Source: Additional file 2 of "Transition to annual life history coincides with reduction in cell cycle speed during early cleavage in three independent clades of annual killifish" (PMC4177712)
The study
Annual killifish live in temporary ponds and their embryos survive the dry season in diapause; related non-annual species do not have this life cycle. The authors film embryos of both kinds by time-lapse microscopy and note when the early cell divisions occur.

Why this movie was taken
It puts one embryo of each kind side by side. Left: Aphyosemion striatum (non-annual). Right: Nothobranchius furzeri (annual). Both are untreated, in brightfield, with no fluorescent marker. Eggs were embedded in low-gelling agarose and filmed on a stereomicroscope in a room held at 26°C, with a photo every 2 to 5 min depending on species. Cells divide at the animal pole, the top part, above the yolk. Each panel has its own day label and clock (apparently h:min); the two clocks already differ in the first frame, so read each panel by its own clock. A label at the bottom names the stage. No scale bar is visible; the last frame is darkened.

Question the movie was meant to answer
How does the timing of early cell divisions compare between the two species?

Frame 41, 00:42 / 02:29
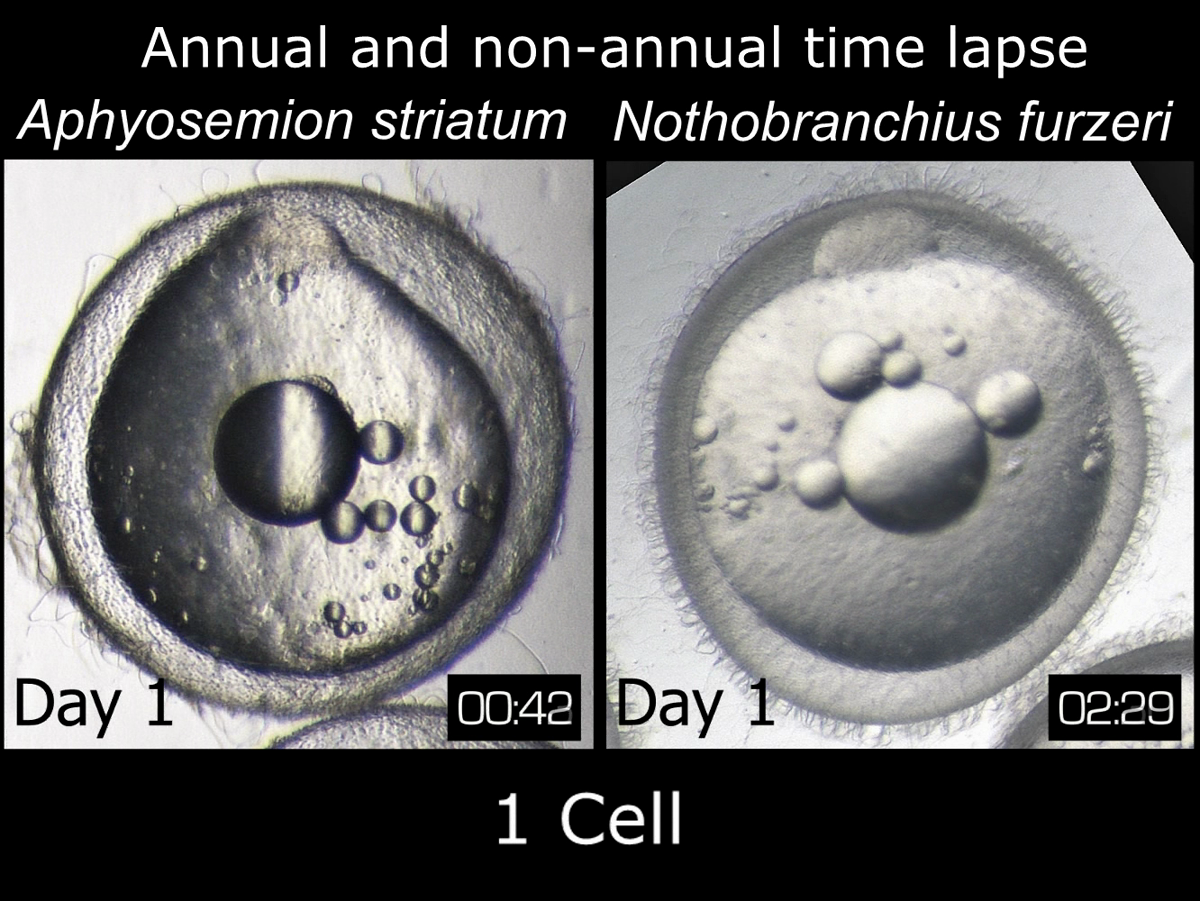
Each killifish embryo is a single cell in which a small cap of cytoplasm, the blastodisc, sits on a large yolk with lipid droplets that store fuel. A perivitelline space separates the egg from a tough chorion, whose surface filaments are visible in both species. In teleosts, fertilisation drives cytoplasm toward the animal pole, and cleavage then cuts only this disc, leaving the yolk undivided. Early divisions generally alternate DNA replication and mitosis with little or no growth, run on maternal mRNA and protein, and are paced by cyclin–Cdk1 oscillations. The film asks whether that maternal clock runs at the same rate in the annual and the non-annual embryo.

Both embryos are still at one cell: neither blastodisc shows a cleavage furrow. The Nothobranchius disc is a smooth, rounded dome, well set off from the yolk. In Aphyosemion the yolk tapers to a peak beneath a narrower cap, perhaps because cytoplasm is still gathering there or the cortex is contracting. Nothobranchius is uncleaved at 02:29, whereas Aphyosemion is shown at 00:42. If both clocks start at fertilisation, the annual embryo has a long first cycle, but a slower rhythm can only be judged from the intervals between later divisions.

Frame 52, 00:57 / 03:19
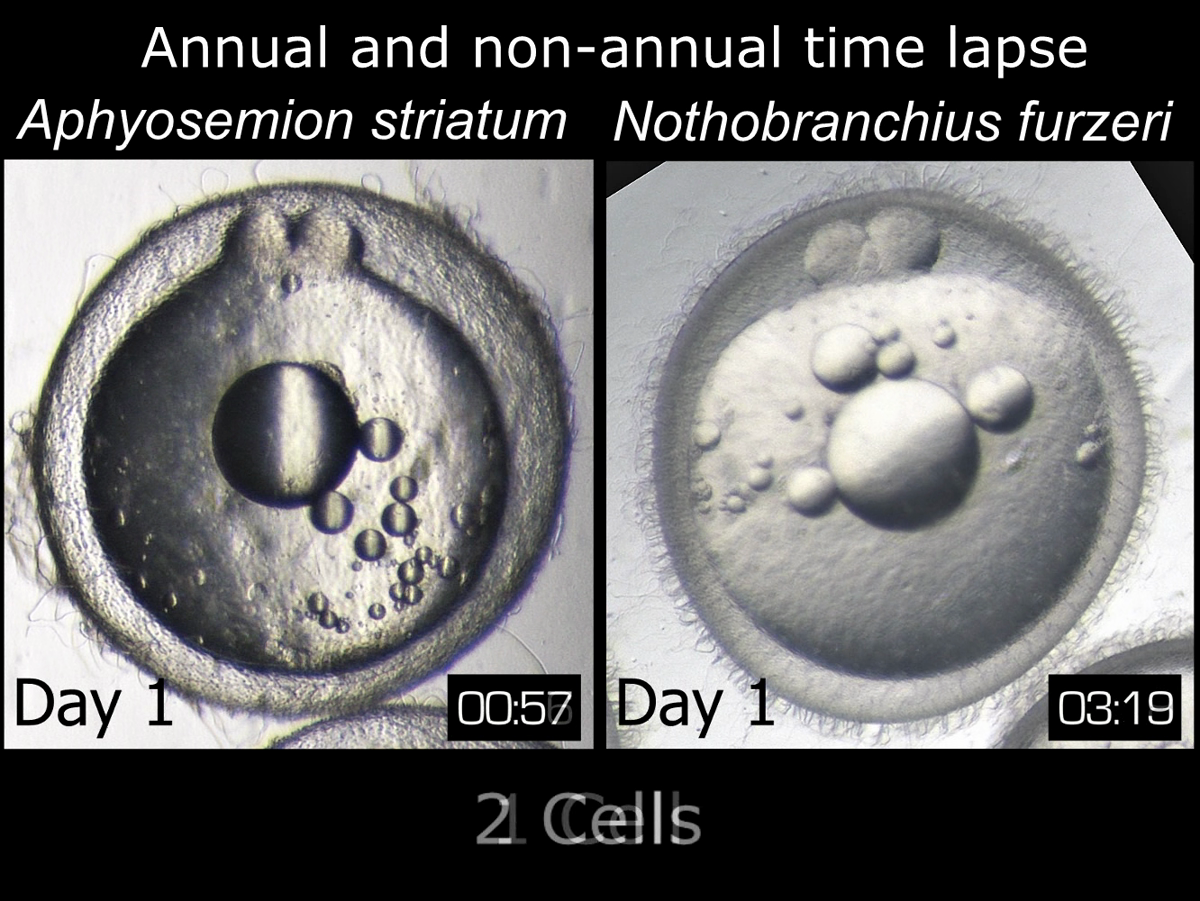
Both embryos complete the visible part of their first cleavage, each turning one blastodisc into two blastomeres above an undivided yolk. In Aphyosemion the cap broadens by 00:45, a central cleft is present by 00:49, and it deepens into two rounded lobes by 00:57. The Nothobranchius disc first flattens and widens, still without a clear furrow at 03:09, then shows two rounded cells at 03:19. In other fish embryos, the spindle sets the furrow's position, an actomyosin band pulls it inward and added membrane builds the new walls; the same machinery probably acts here.

The Aphyosemion yolk peak relaxes into rounded shoulders as the furrow forms, which favours a transient cortical contraction, although cytoplasm reaching the cap could contribute.

The near-simultaneous splits come from panels playing at different rates. If the clocks start at fertilisation, first cleavage comes about four times later in Nothobranchius. That interval also includes events preceding the first mitosis, so the next cycle is the better test.

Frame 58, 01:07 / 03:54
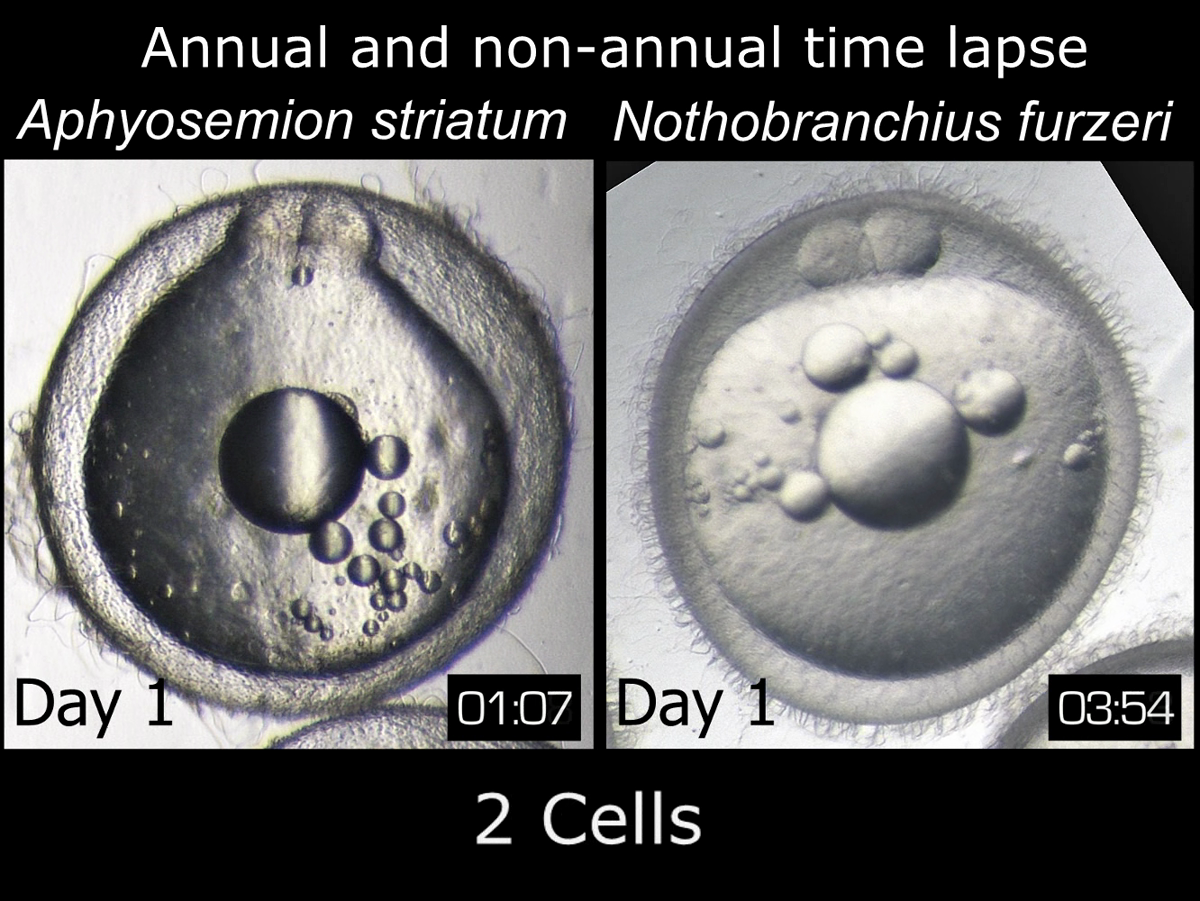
Both embryos stay at two cells, apparently between divisions. After the first furrow, sister blastomeres lose their rounded form and press together: in Aphyosemion the open cleft narrows and the cap flattens and broadens, while in Nothobranchius the cells settle against each other along a clear boundary. In dividing cells generally, cortical tension rises for mitosis and cytokinesis and then falls, letting adhesion flatten the contact; that probably happens here.

The Aphyosemion yolk draws up again into a peak beneath the cap, and the lipid droplets sink, so the relaxation seen at cleavage has reversed. This return suggests a cortical contraction tied to the cell cycle, perhaps through Cdk1 and actomyosin, more than one-time gathering of cytoplasm. Nothobranchius shows no comparable peak; only its small yolk droplets drift, one coming to overlap a larger droplet.

Nothobranchius has now spent at least 35 minutes at two cells, against about 10 since Aphyosemion's lobes were distinct. Neither second cycle has ended, so their lengths remain open.

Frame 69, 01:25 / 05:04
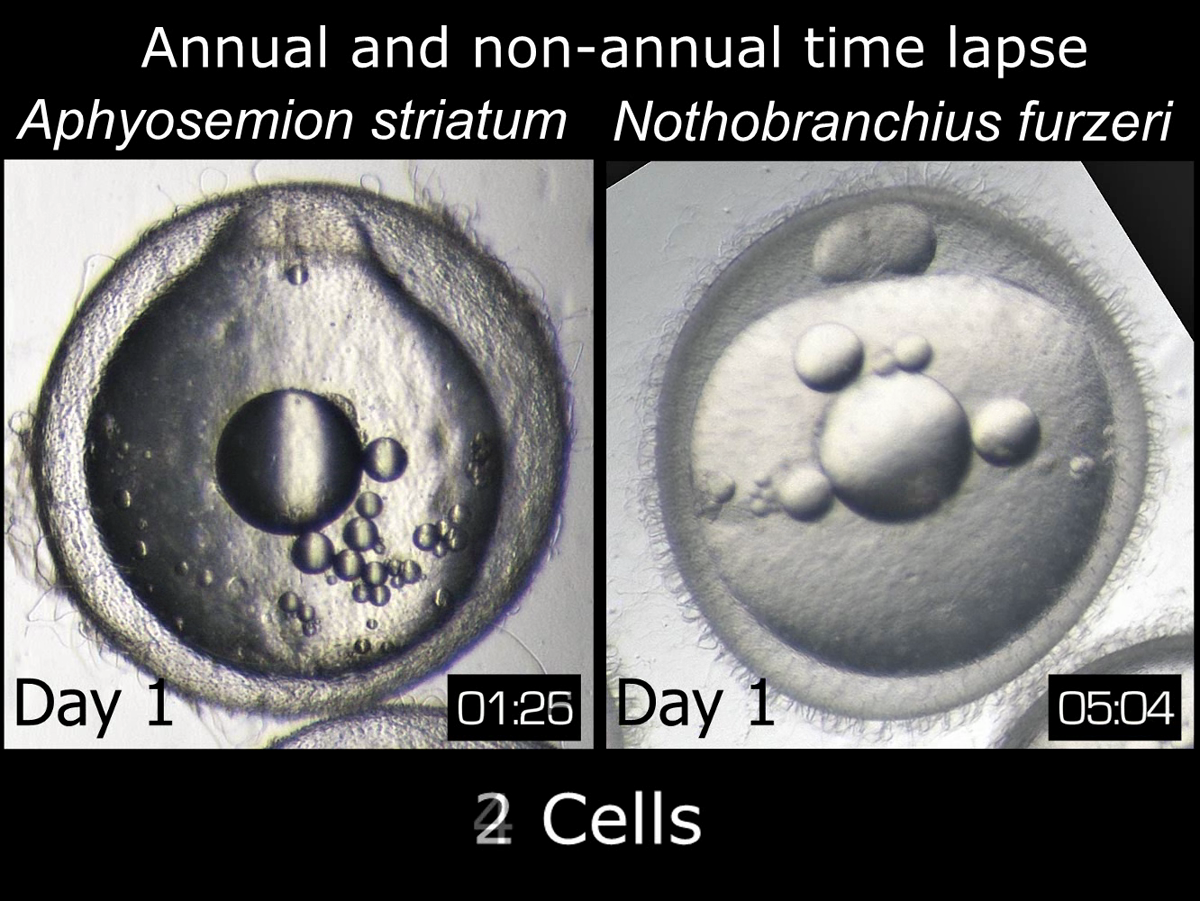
Both embryos are ending the second cycle, but neither yet shows four separate blastomeres. The second furrow normally runs at right angles to the first, so from the side it could lie nearly in the image plane and stay hidden.

In Nothobranchius the sister cells press together until their boundary is faint by 04:24, forming one compact oval. Low cortical tension and cadherin-based adhesion probably spread the contact without fusing the cells. The boundary then sharpens at 04:49–04:54, and by 05:04 the oval has abruptly shortened from both ends while the boundary fades. Cells that round up or elongate along the line of sight would shorten it in this way, so second cleavage is probably starting with its furrow out of view.

Aphyosemion keeps its cleft and narrow neck until about 01:22. By 01:25 the cap is flat and smooth-sided and the neck has eased, although the yolk still tapers. A similar broadening preceded first cleavage, which modestly supports a cortical cycle coupled to division.

Nothobranchius has passed nearly two hours since its first furrow, Aphyosemion about 35 minutes, so the annual embryo's slowness extends beyond events before first mitosis.

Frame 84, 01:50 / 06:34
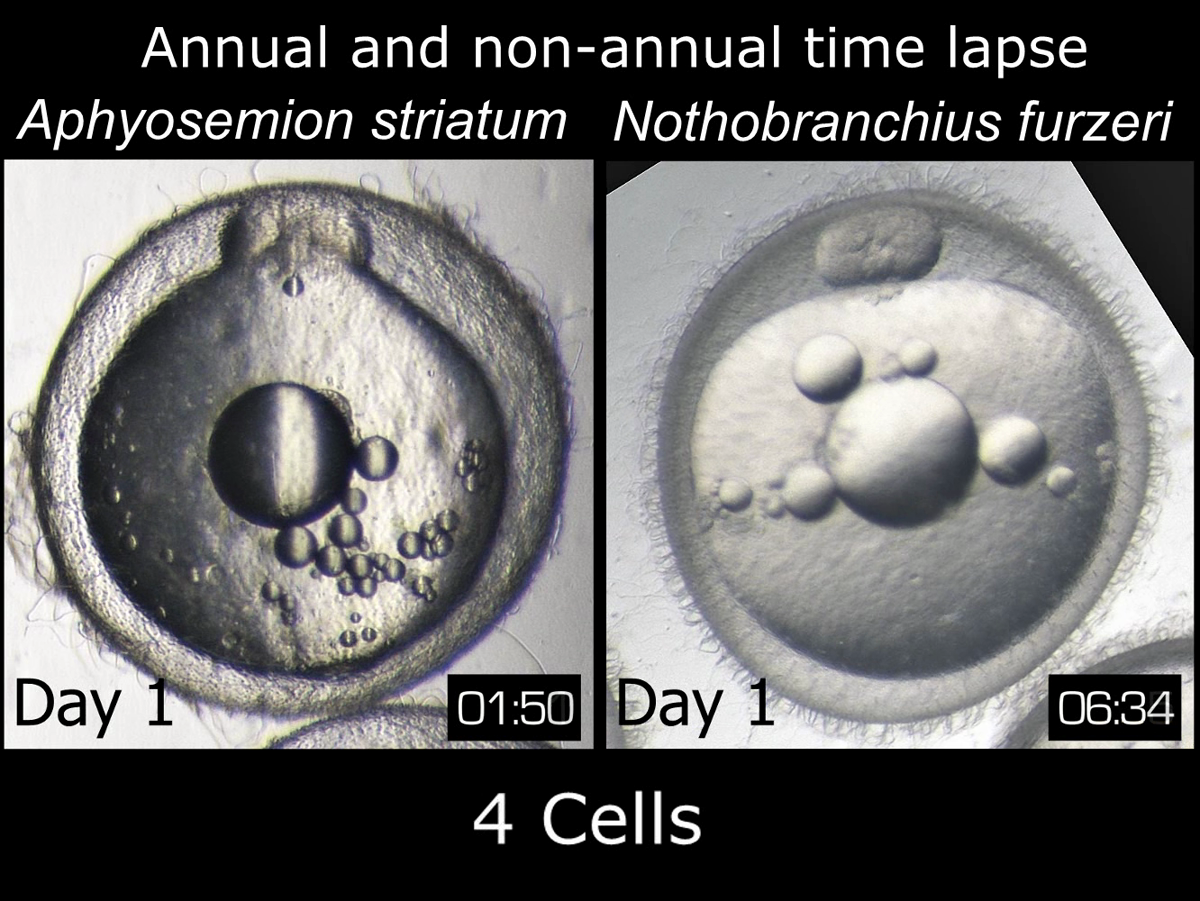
Both embryos pass through second cleavage, cutting the same small disc into more blastomeres without visible growth. In Aphyosemion the flat cap swells from about 01:36 and rounds into several lobes on a sharp neck by 01:39. In Nothobranchius the oval stays short at 05:04–05:24, then lengthens again, and two boundaries open at its base by about 05:54–06:19. The second furrow was therefore probably cut around 05:04–05:24, face-on to the view. The stage label reads four cells, but blastomeres lie behind others, so I cannot count all four in either embryo. By 06:34 new creases are breaking the Nothobranchius surface, which may be the next round beginning.

The Aphyosemion yolk rounds its shoulders as the cap divides, then tapers again by 01:50. This second relaxation and return strengthens the case for a cortical contraction tied to the cell cycle, as in amphibian eggs, where the surface relaxes on entry into M-phase and contracts on exit (PMC5636809). Nothobranchius does not visibly show it.

First to second cleavage took about 50 minutes in Aphyosemion and probably about two hours in Nothobranchius. The annual embryo's cycle itself therefore appears about two and a half times longer, perhaps through slower Cdk1 cycling or a longer interphase; brightfield cannot say which phase is extended.

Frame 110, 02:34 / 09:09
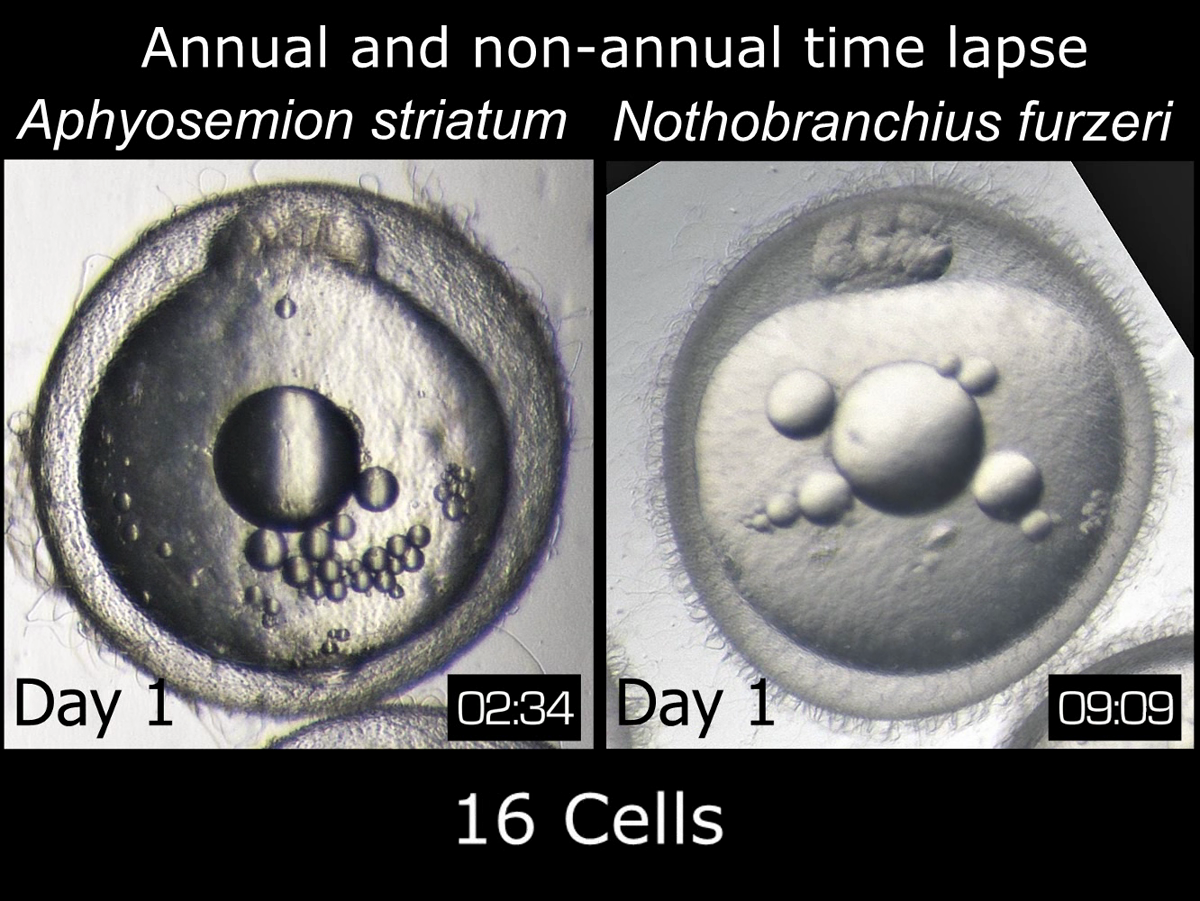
Aphyosemion runs through one further round of cleavage while Nothobranchius appears to run through two, each dividing the same maternal cytoplasm into smaller blastomeres above an uncut yolk. The Aphyosemion cap lies flat and smooth-sided at 02:06, bulges at one side from about 02:14, and forms several lobes by 02:28. Its yolk tapers before this and rounds as the lobes appear, the third such match of yolk relaxation with cleavage.

In Nothobranchius a long groove opens at 06:39–06:54 and splits the cap into two tiers while the outline shortens, probably third cleavage. From about 08:09 both tiers break into smaller rounded cells, probably the fourth. The stage label reads sixteen, which fits four rounds in Nothobranchius, but only three have been visible in Aphyosemion, so it may still have about eight cells. Overlapping cells prevent a direct count.

Second to third cleavage therefore took about 40 minutes in Aphyosemion and about 100 in Nothobranchius. The annual embryo again cycles roughly two and a half times more slowly, as expected if its maternal cell-cycle oscillator runs slowly, although other slow steps could do the same.

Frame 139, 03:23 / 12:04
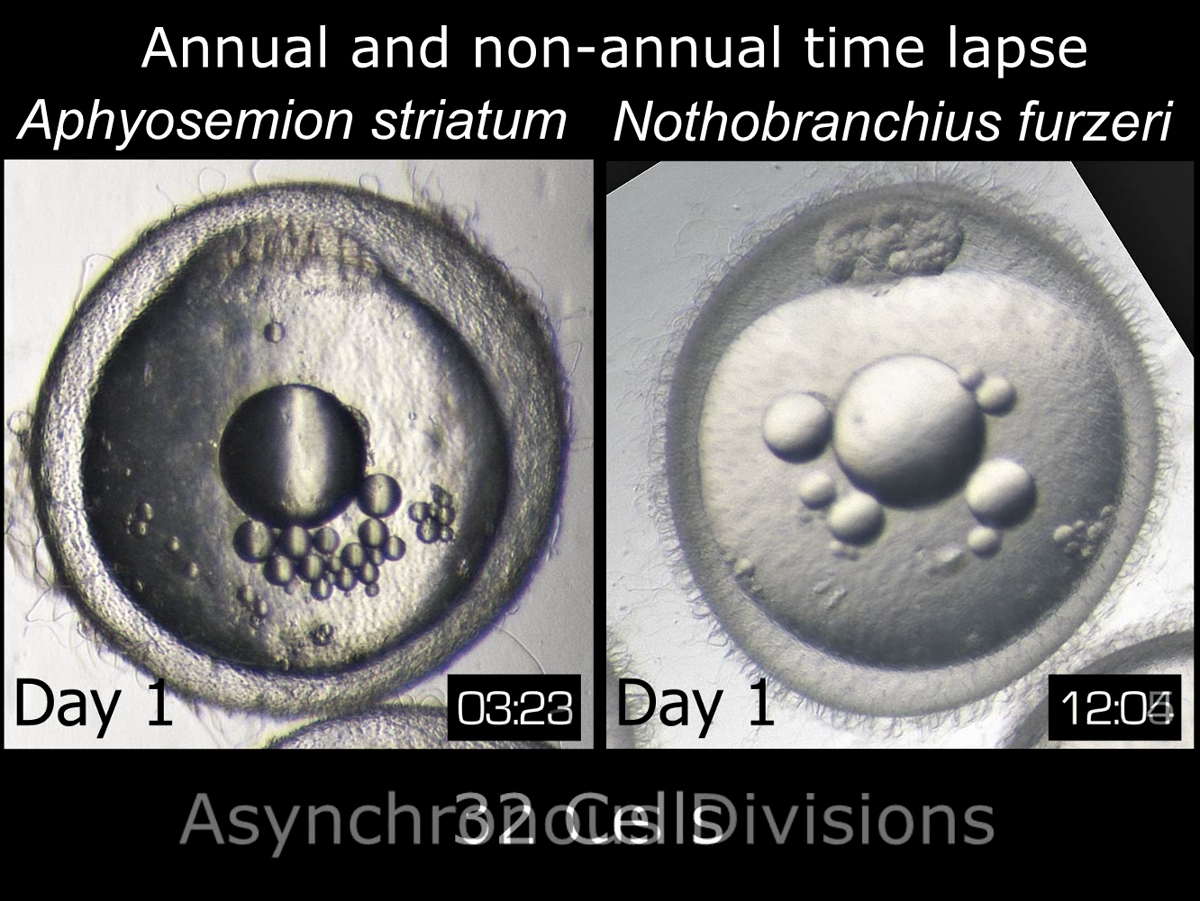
Cleavage continues to partition the same cytoplasm without visible growth. The Aphyosemion cap, lobed at 02:34, merges smoothly into a tapered yolk by 02:51, bulges above rounded shoulders at 02:56–03:08, then flattens as the yolk tapers again by 03:23. This is its fourth contour cycle, about 40 minutes after the third, and supports cortical tension that cycles with division. It would take the embryo from about eight to sixteen cells if every cell divided, so the label of 32 probably runs ahead of it.

The Nothobranchius cap swells into a few large bulges at 09:14–09:44, breaks into smaller cells from about 09:49, looks coarser again around 10:39–11:14, and becomes a finer cobble of small rounded cells by 12:04. One or two more rounds would explain this alternation. It shows no comparable yolk taper.

The label now announces asynchronous divisions, but overlapping cells hide individual mitoses, so I cannot see synchrony being lost. In zebrafish, cycles desynchronise near the midblastula transition, at about the tenth division, yet medaka cells already drift apart at the fifth (PMC3131289), so an early start would not be unusual for a fish. It might reflect oscillators drifting between separate cells.

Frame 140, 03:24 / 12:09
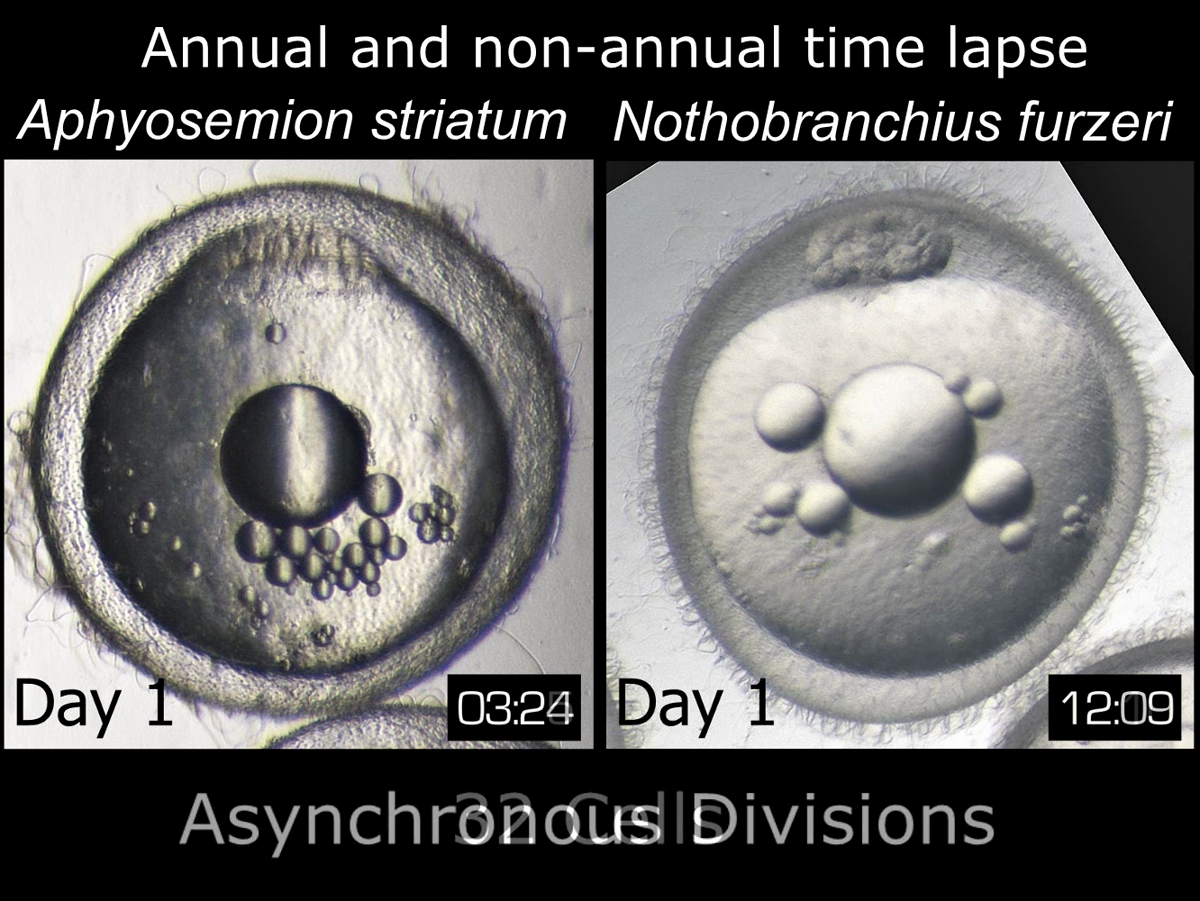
Neither embryo visibly completes another round of cleavage here, as expected when about one minute in Aphyosemion and five in Nothobranchius are only a few percent of their apparent cycles. The Aphyosemion cap stays flat over a tapered yolk, so the contracted-looking state outlasts a single frame, consistent with a sustained phase of cortical tension.

In Nothobranchius the blastoderm remains a compact cobble, but its surface pattern changes at once and a rounded blastomere near its lower edge is no longer distinct. The whole egg, chorion filaments included, shifts in the same step, and the lipid droplets flanking the largest one jump toward the animal pole. The egg has probably been tilted or moved, which would bring other cells into view. I therefore attribute the new texture to a changed viewpoint and not to asynchronous mitoses.

